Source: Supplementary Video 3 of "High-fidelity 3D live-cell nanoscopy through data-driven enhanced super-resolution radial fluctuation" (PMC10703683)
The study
The authors develop eSRRF, which computes an image from small frame-to-frame fluorescence fluctuations in a stack of ordinary microscope frames, and test it on several microscopes and samples.

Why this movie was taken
It is the live-cell HiLO-TIRF (oblique laser illumination near the coverslip) test. COS-7 cells express PrSS-mEmerald-KDEL, a green fluorescent marker of the endoplasmic reticulum (ER) lumen; no drug treatment is described. The only signal is this marker, shown in false colour from black through red and orange to yellow-white with increasing intensity. Raw frames (5 ms exposure, about 95 per second) were recorded for 60 s. The caption says the movie includes wide-field and eSRRF views; eSRRF images were made from 100 raw frames each, at 1 Hz, or with overlapping (rolling) windows at 10 Hz. The exact order and layout of these views is not certain; the movie opens with a title card, and the last frame shows a single panel. Clock in seconds; scale bar 3 µm in that panel.

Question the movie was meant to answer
What does the ER look like over about one minute in a living cell, does its arrangement change, and how do the different views and sampling rates compare?

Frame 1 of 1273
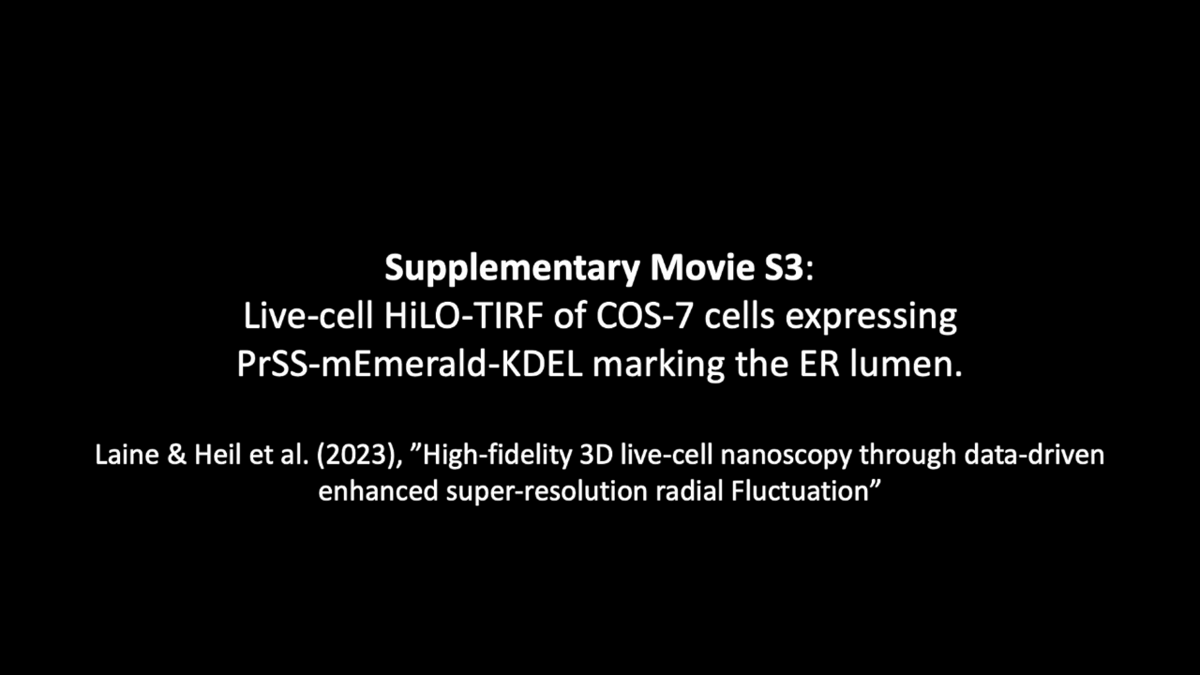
The system is the endoplasmic reticulum of living COS-7 cells, flat monkey kidney fibroblast-like cells whose thin periphery spreads the ER almost into a plane near the coverslip. From other work, this ER is one continuous membrane compartment: sheets lie mostly near the nucleus, and tubules joined at three-way junctions form a polygonal network further out. Reticulons and REEPs curve the tubules, atlastin GTPases fuse them, and microtubule motors or growing microtubule tips pull out new ones, so junctions slide and loops close within seconds.

The reporter, PrSS-mEmerald-KDEL, carries a signal sequence (PrSS) that sends it into the lumen, while KDEL receptors return escaped copies from the Golgi. It therefore reports the enclosed space, and its brightness depends on local luminal volume and reporter concentration; it does not show the membrane proteins or cytoskeleton directly.

The experiment follows an undrugged network for about a minute, asking whether its arrangement changes and how much of that remodelling survives at 1 Hz or 10 Hz, since a tubule moving during the roughly one-second, 100-frame window could be blurred or distorted.

The ER's current state cannot be judged yet, because this frame is only the title card naming the cells and marker.

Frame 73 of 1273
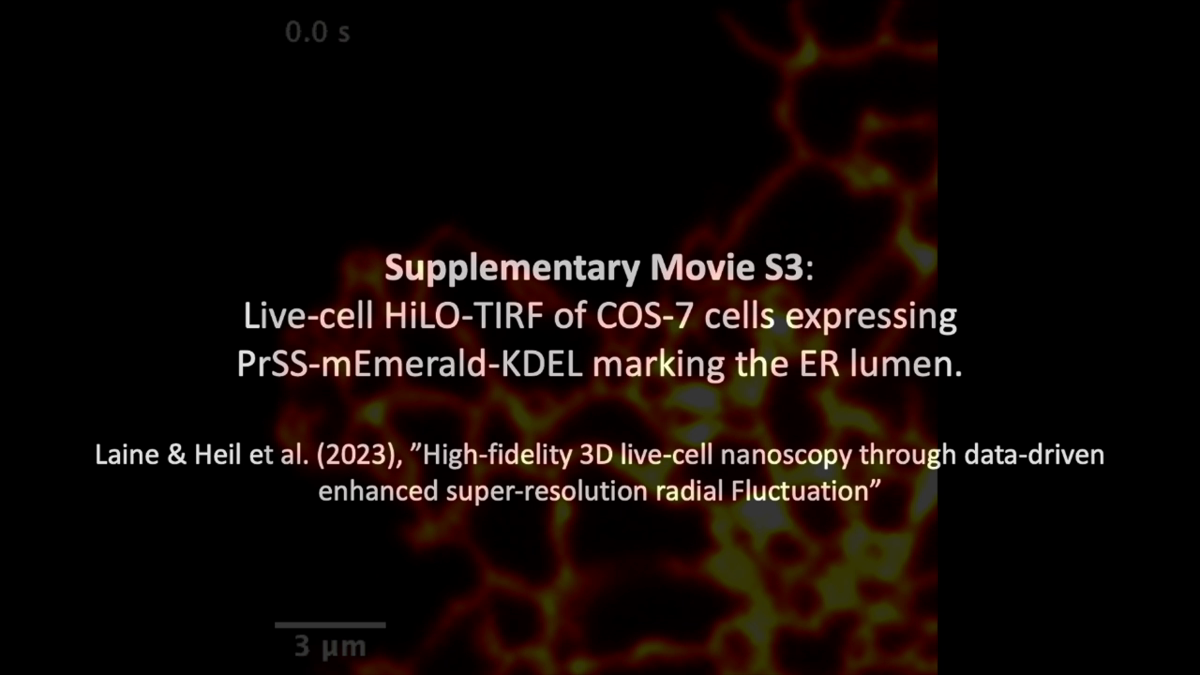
The ER enters its 0.0 s state as a connected lumenal network. PrSS-mEmerald-KDEL fills thin tubules that meet mostly at three-way junctions and enclose open polygons, the largest about 5 µm long and 3 µm across, as expected of the spread-out cell periphery. This is a starting point rather than a change, because the picture is only fading in behind the title, so its rising brightness says nothing about reporter level.

The network is uneven. Sparse tubules reach toward an unlabelled area, probably beyond the cell edge or thin cytoplasm without ER, while a denser region holds broad, brighter patches pierced by holes of around a micrometre or less. There the lumen is probably more voluminous, as small fenestrated sheets or as tightly packed tubules, which other work shows can look like sheets when blurred. The tubules look several hundred nanometres wide, but ER tubules in living COS-7 cells measure about 96 nm [PMC6314542], so optical blur probably sets their width here.

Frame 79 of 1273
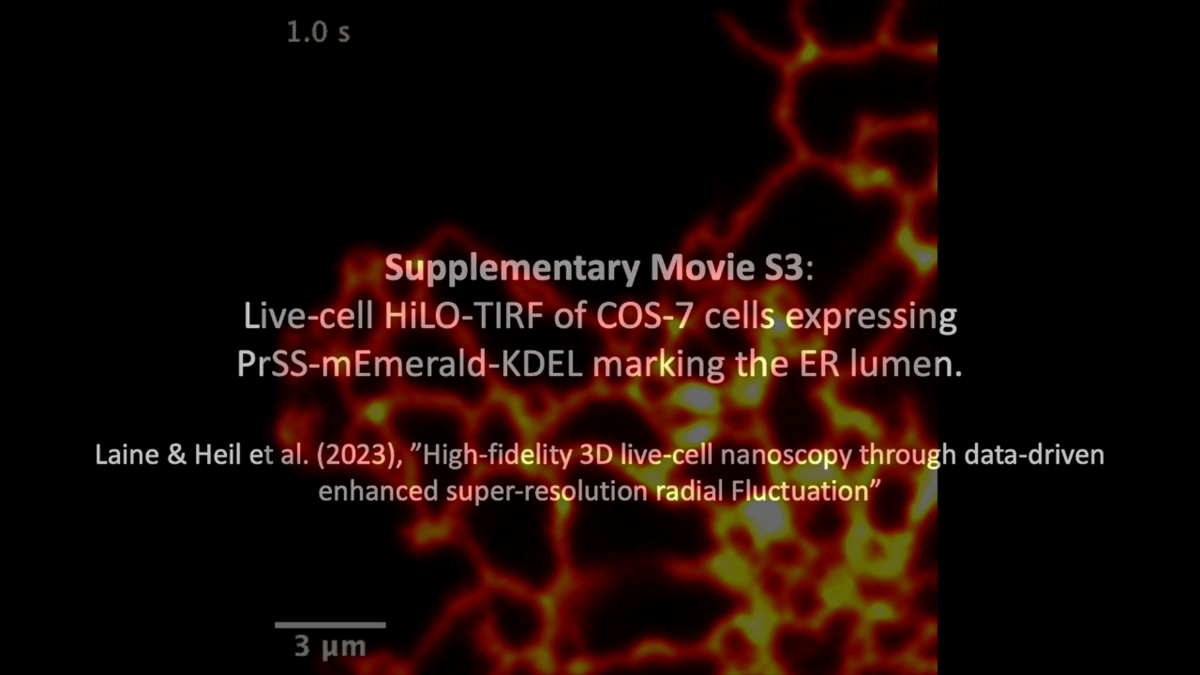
The ER keeps its main framework over this first second while parts of it flex. The large polygons and most three-way junctions persist from 0.0 to 1.0 s, so any remodelling is local. The clearest candidate is a small loop in the sparse periphery: the tubule's bright bend looks slimmer and more smoothly curved by 1.0 s. In the denser region, a small gap inside a bright patch also seems to change outline while its neighbours stay in place.

Thermal bending of the soft tubules, pulling by motors along microtubules, or lumen redistributing along the tubule could each do this; with no microtubule marker, the movie cannot separate them. I see no convincing new fusion or break.

The overall brightening is still the fade-in, so it does not report more PrSS-mEmerald-KDEL. The clock's step from 0.0 to 1.0 s suggests 1 Hz sampling here, which would skip any movement that reversed within the second.

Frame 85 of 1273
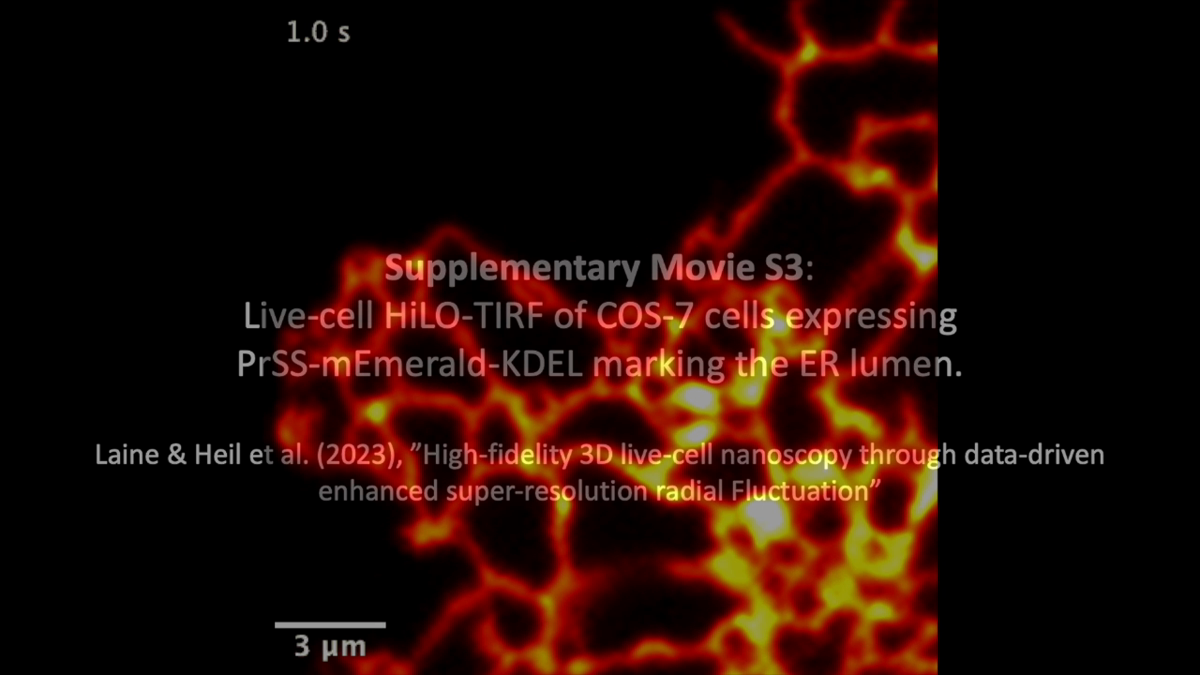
The ER shows no new behaviour here: the clock stays at 1.0 s and every junction, polygon and bright patch keeps its place, so this is the same biological moment. The rising brightness is still the fade-in, not reporter accumulation or swelling of the lumen.

The clearer view does reveal an uneven network. Most tubules have well-defined edges, but along one side of a large polygon beside the dense region, PrSS-mEmerald-KDEL forms a weak, hazy band instead of a crisp line. A tubule there probably swept sideways while the signal was being collected, or lies slightly above the best-focused plane; a single time point cannot tell these apart. If it moved, that polygon edge is a likely place for later sliding or loop closure. In the dense region, the holes inside the bright patches stay open, which still fits either fenestrated sheets or crowded tubules.

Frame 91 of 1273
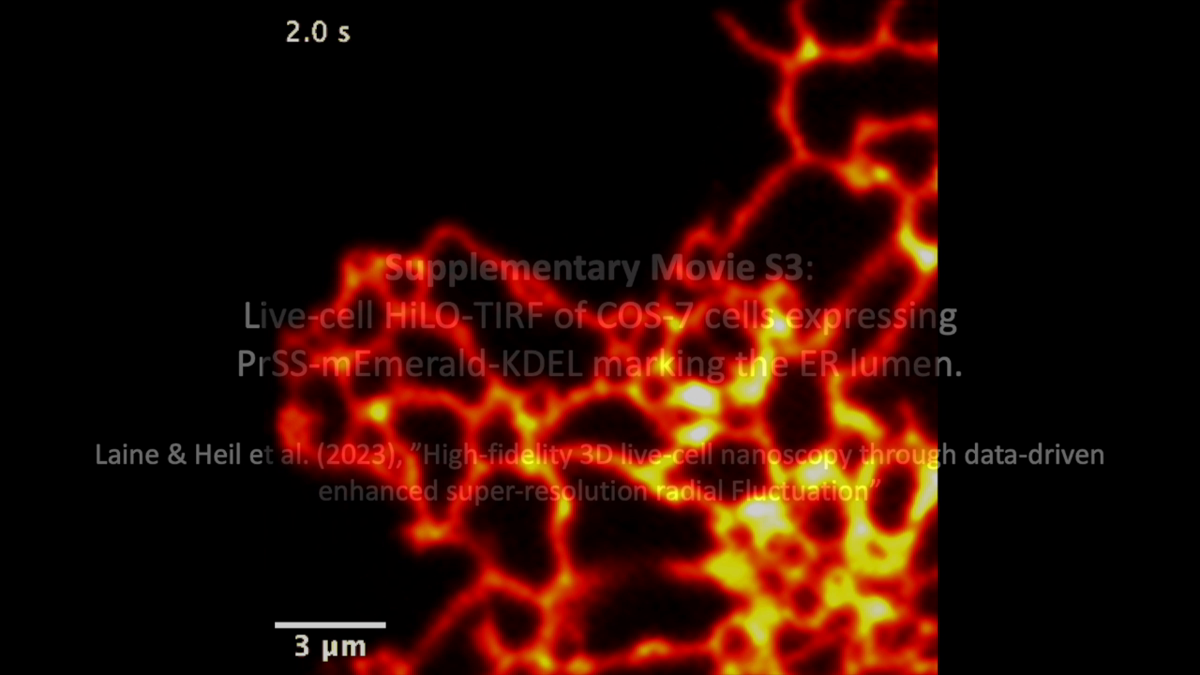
The ER remodels locally in its dense region between 1.0 and 2.0 s, while the surrounding polygons and most three-way junctions hold. The brightest compact patch becomes flatter and more irregular, and the outlines of small holes beside it shift, including the one inside a neighbouring ring-like patch. Lumen and membrane are probably redistributing among closely packed tubules or around fenestrations in a small sheet. In other COS-7 work, dense tubule clusters rearrange this quickly, but this marker cannot tell the two structures apart. I see no clear fusion or break, and the general brightening is still the fade-in.

The hazy band along the large polygon persists at 2.0 s, and no crisp tubule has replaced it. That weakens the idea of a single sideways sweep at 1.0 s. A tubule that keeps wobbling, or one slightly out of focus, now fits better. The long peripheral tubules barely move, so over this second the larger framework is more stable than the crowded lumen within it.

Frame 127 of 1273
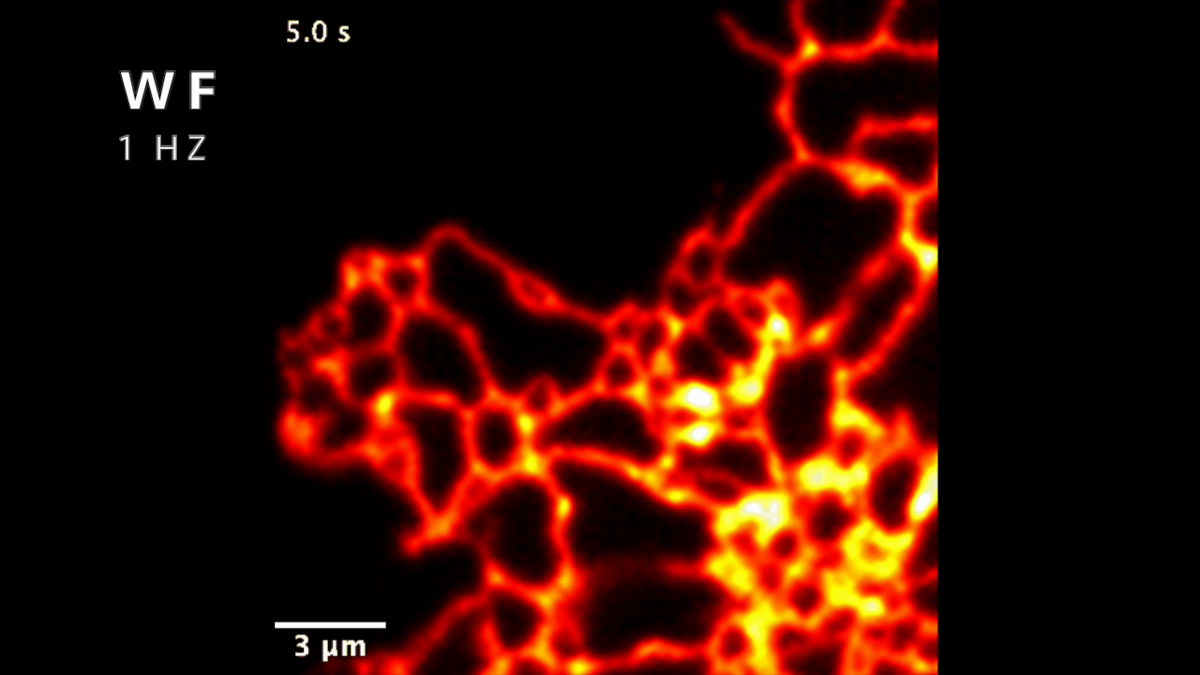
The ER keeps its framework from 2.0 to 5.0 s while remodelling a few edges. The clearest change is in the polygon below a small oval loop: at 3.0 s a short, hooked process projects from its weak side into the open space, then fades to haze by 5.0 s. It is probably a tubule that began to grow or swung into the polygon and then retracted, detached or left focus; I see no stable fusion across the gap. As the hook fades, the limb between the blunt tip and the oval loop thickens and shows a narrow slit, as if a second tubule now lay against it.

Nearer the dense region, a thin strand begins to divide an open hole at 4.0 s and is clearer at 5.0 s, while the triangular patch beside it thins. A tubule may have peeled from the patch or formed a new bridge. The two brightest patches stay put, so crowded lumen is not uniformly restless. The label now identifies this as the 1 Hz wide-field view, so intermediate steps may be missed.

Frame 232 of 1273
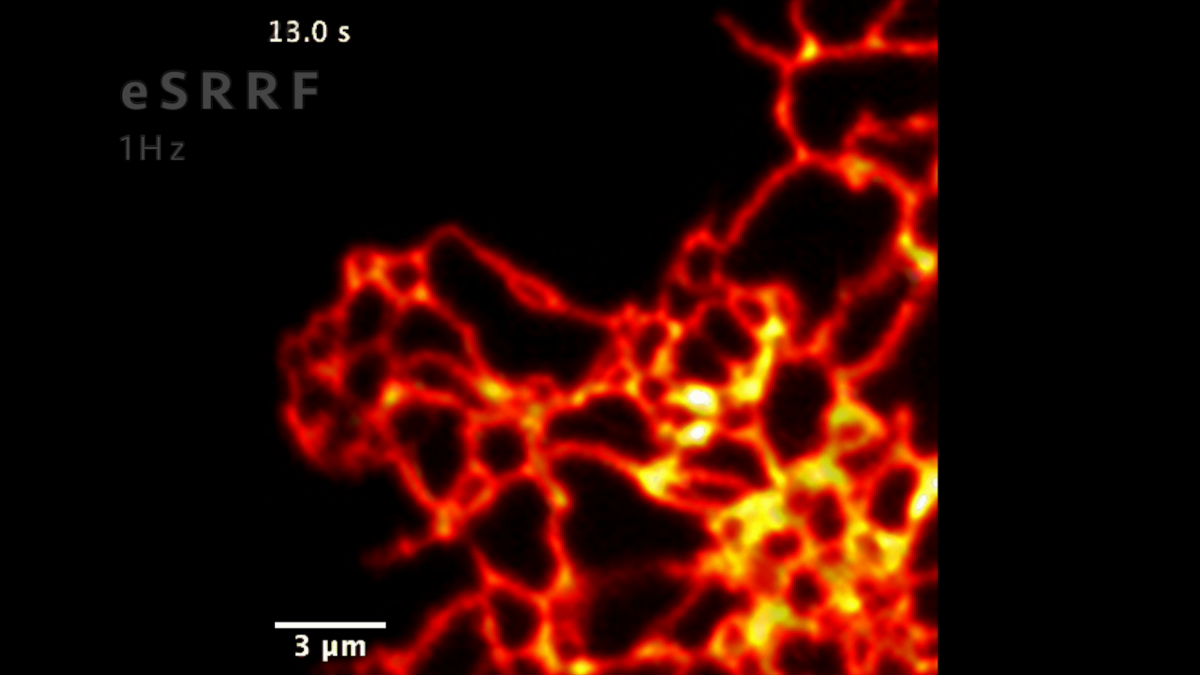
The ER extends and connects tubules over these 8 s. The blunt tip below the small oval loop lengthens by about 1 µm into unlabelled space, mostly between 5.0 and 9.0 s, then stalls with a free end. In the polygon above the loop, a stub appears by 8.0 s, lengthens to 10.0 s and arches to the far side by 12.0 s. This probable fusion divides the polygon and still holds at 13.0 s. A second tubule, straight and over 2 µm long, crosses the large polygon beside the dense region between 5.0 and 6.0 s and persists. Kinesin-driven sliding or a growing microtubule tip could pull such tubules out, and atlastin would be the likely fusogen, though none is labelled.

The oval loop rounds up, suggesting that tension on it changed, while a narrow loop opens along the limb below it. The weak polygon edge sharpens from 7.0 s, so the hook may have been that edge swinging or a side branch that joined the limb.

Total signal drops by roughly a tenth from 2.0 s, probably photobleaching. The view is now blending into eSRRF, so the slimmer tubules at 13.0 s do not show the lumen narrowing.

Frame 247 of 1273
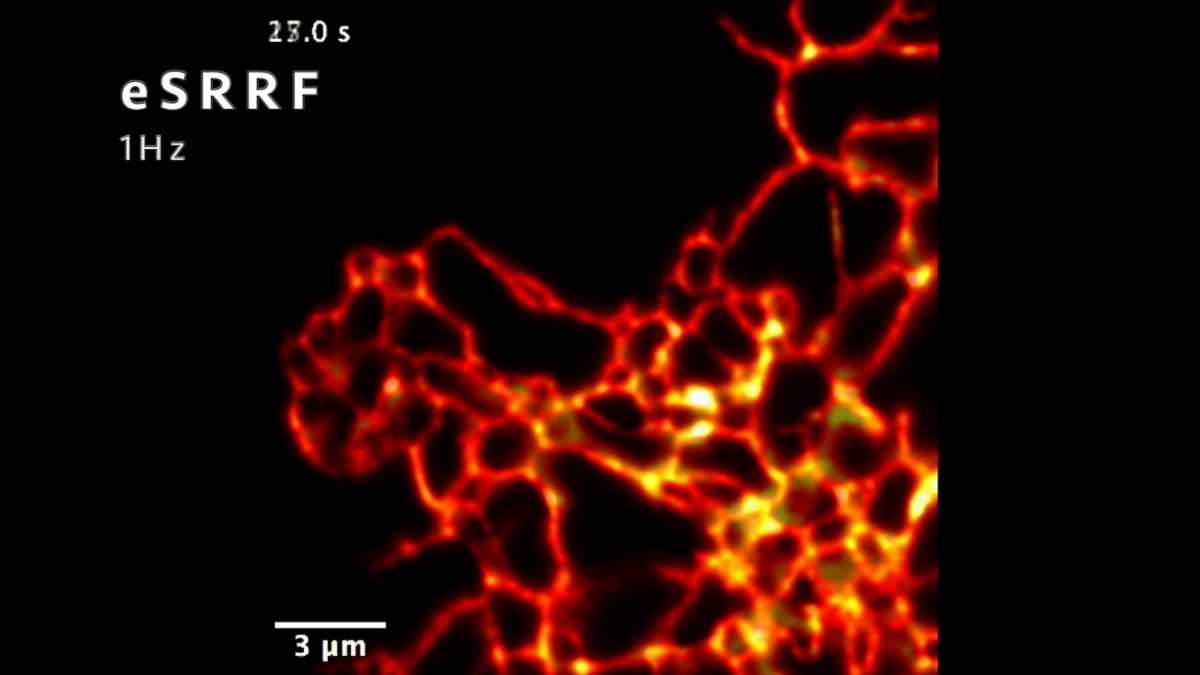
The ER is now shown about 14 s later than in the last view: an eSRRF image near 27 s is blended over the fading wide-field view, so the clock digits overlap and the differences from 13.0 s give no rate. Over that gap most of the framework holds, but a thin, straight tubule now stands in the largest upper polygon, where none was seen at 13.0 s. It is rooted on the lower tubule and points at the opposite side without clearly meeting it, so I would not call it a fusion. Extension by a motor or a growing microtubule tip is plausible, as both can pull free-ended tubules across open space.

Elsewhere, crowded lumen near the dense region opens around a rounder hole, and the far lobe now shows several small loops. Some blurred patches are therefore probably packed tubules, though small fenestrated sheets remain possible. The blunt tip stays stalled with its free end, and the hazy band beside the dense region stays diffuse, which fits weak focus or repeated motion. The slimmer tubules come with the change of view, not from a narrowing lumen.

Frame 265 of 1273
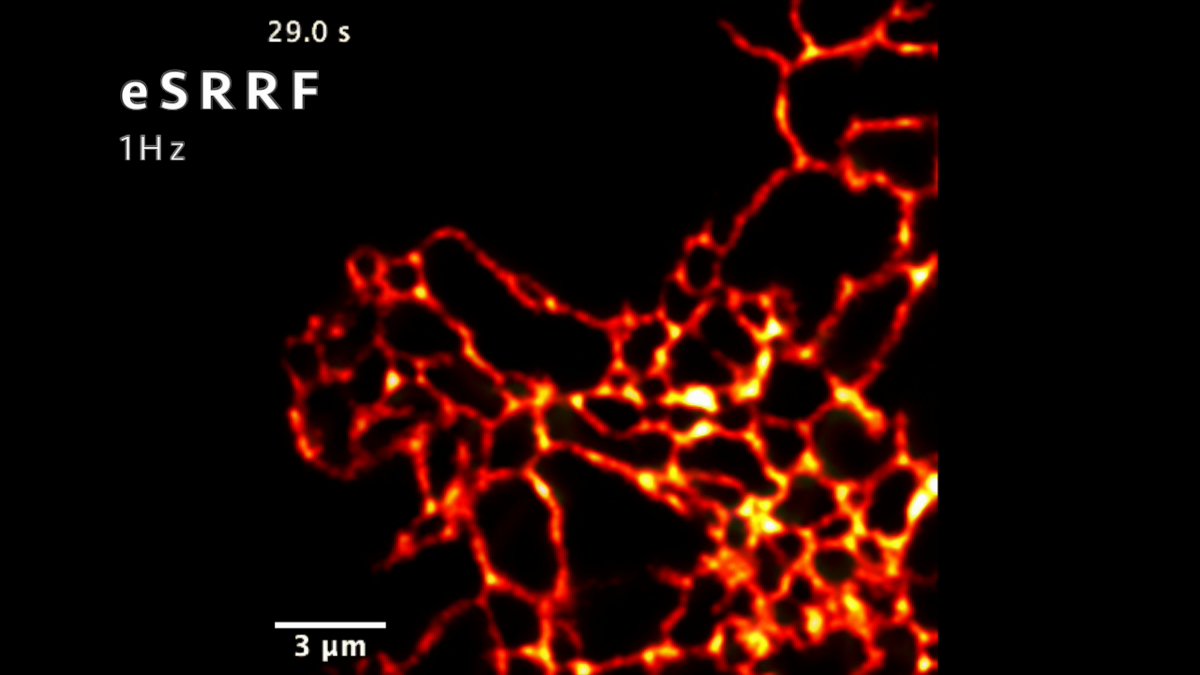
The ER retracts a free tubule about 2 µm long within roughly a second, while its larger framework holds. In the largest upper polygon, the strand is a pointed spike rooted on the lower tubule at 28.0 s; by 29.0 s only a short stub remains. This tubule probably never fused with the opposite side, so when its motor or microtubule-tip attachment failed, membrane tension could reel it in; in other work, tubes pulled by microtubule tips retract when they detach or the microtubule shortens [PMC7090928]. Tilting out of the illuminated layer is also possible.

Near the blunt tip, tubules rearrange into a small loop between 28.0 and 29.0 s, and the neighbouring round loop becomes more angular, probably as junctions slide. The brightest lumenal patches stay put.

The dense region now resolves into many small polygons, favouring packed tubules over continuous sheet, but this sharpening reflects the fading wide-field view.

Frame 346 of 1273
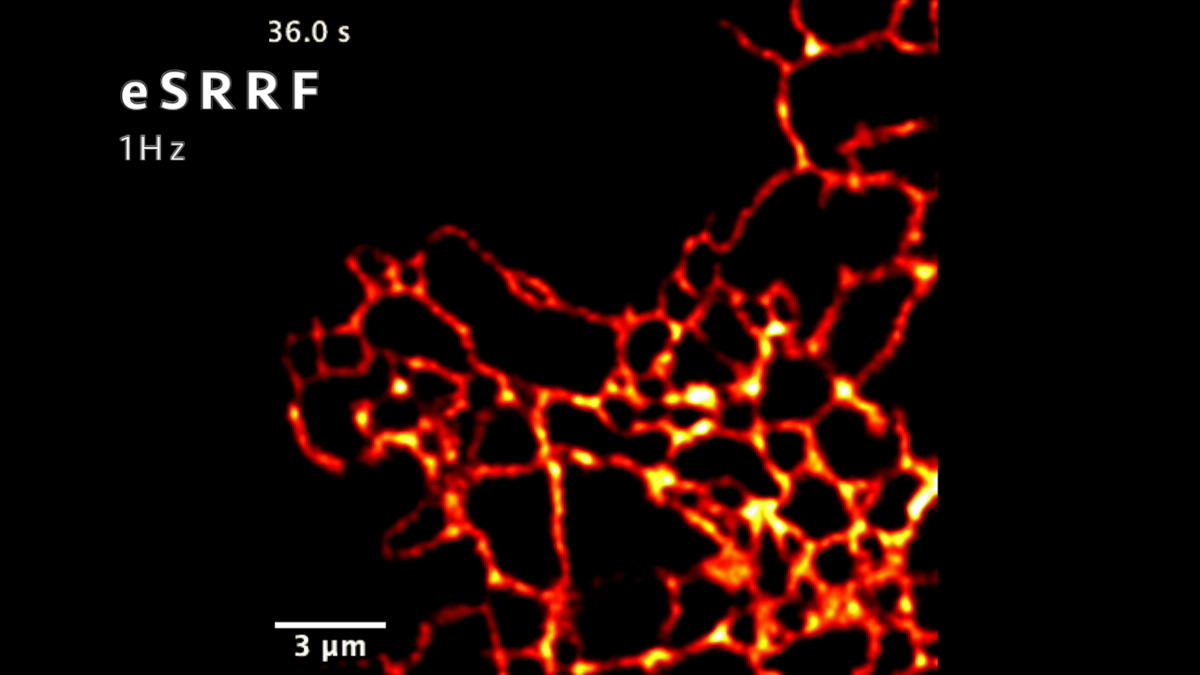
The ER now simplifies one junction while opening a loop elsewhere. Beside the large central polygons, a junction has split into a small triangle of tubules by 31.0 s. The triangle shrinks over the next seconds and is gone by 36.0 s, leaving a single junction on a nearly straight tubule. This fits junction sliding and ring closure, in which membrane tension shortens the tubules; in other work, atlastin fusion and lunapark at junctions influence such steps.

Nearby, a tubule wall disappears between 30.0 and 31.0 s and its lumen gathers into a tangle. The outer loop toward the sparse periphery also loses its lower connection and ends freely by 36.0 s, so a tubule there broke or left focus. The blunt process opens into a narrow loop from 32.0 s, so its end is now a hairpin, perhaps two tubules that had been unresolved.

In the largest upper polygon, a spur grows inward by 32.0–33.0 s and has shortened by 36.0 s without crossing. The brightest lumenal patches barely move.

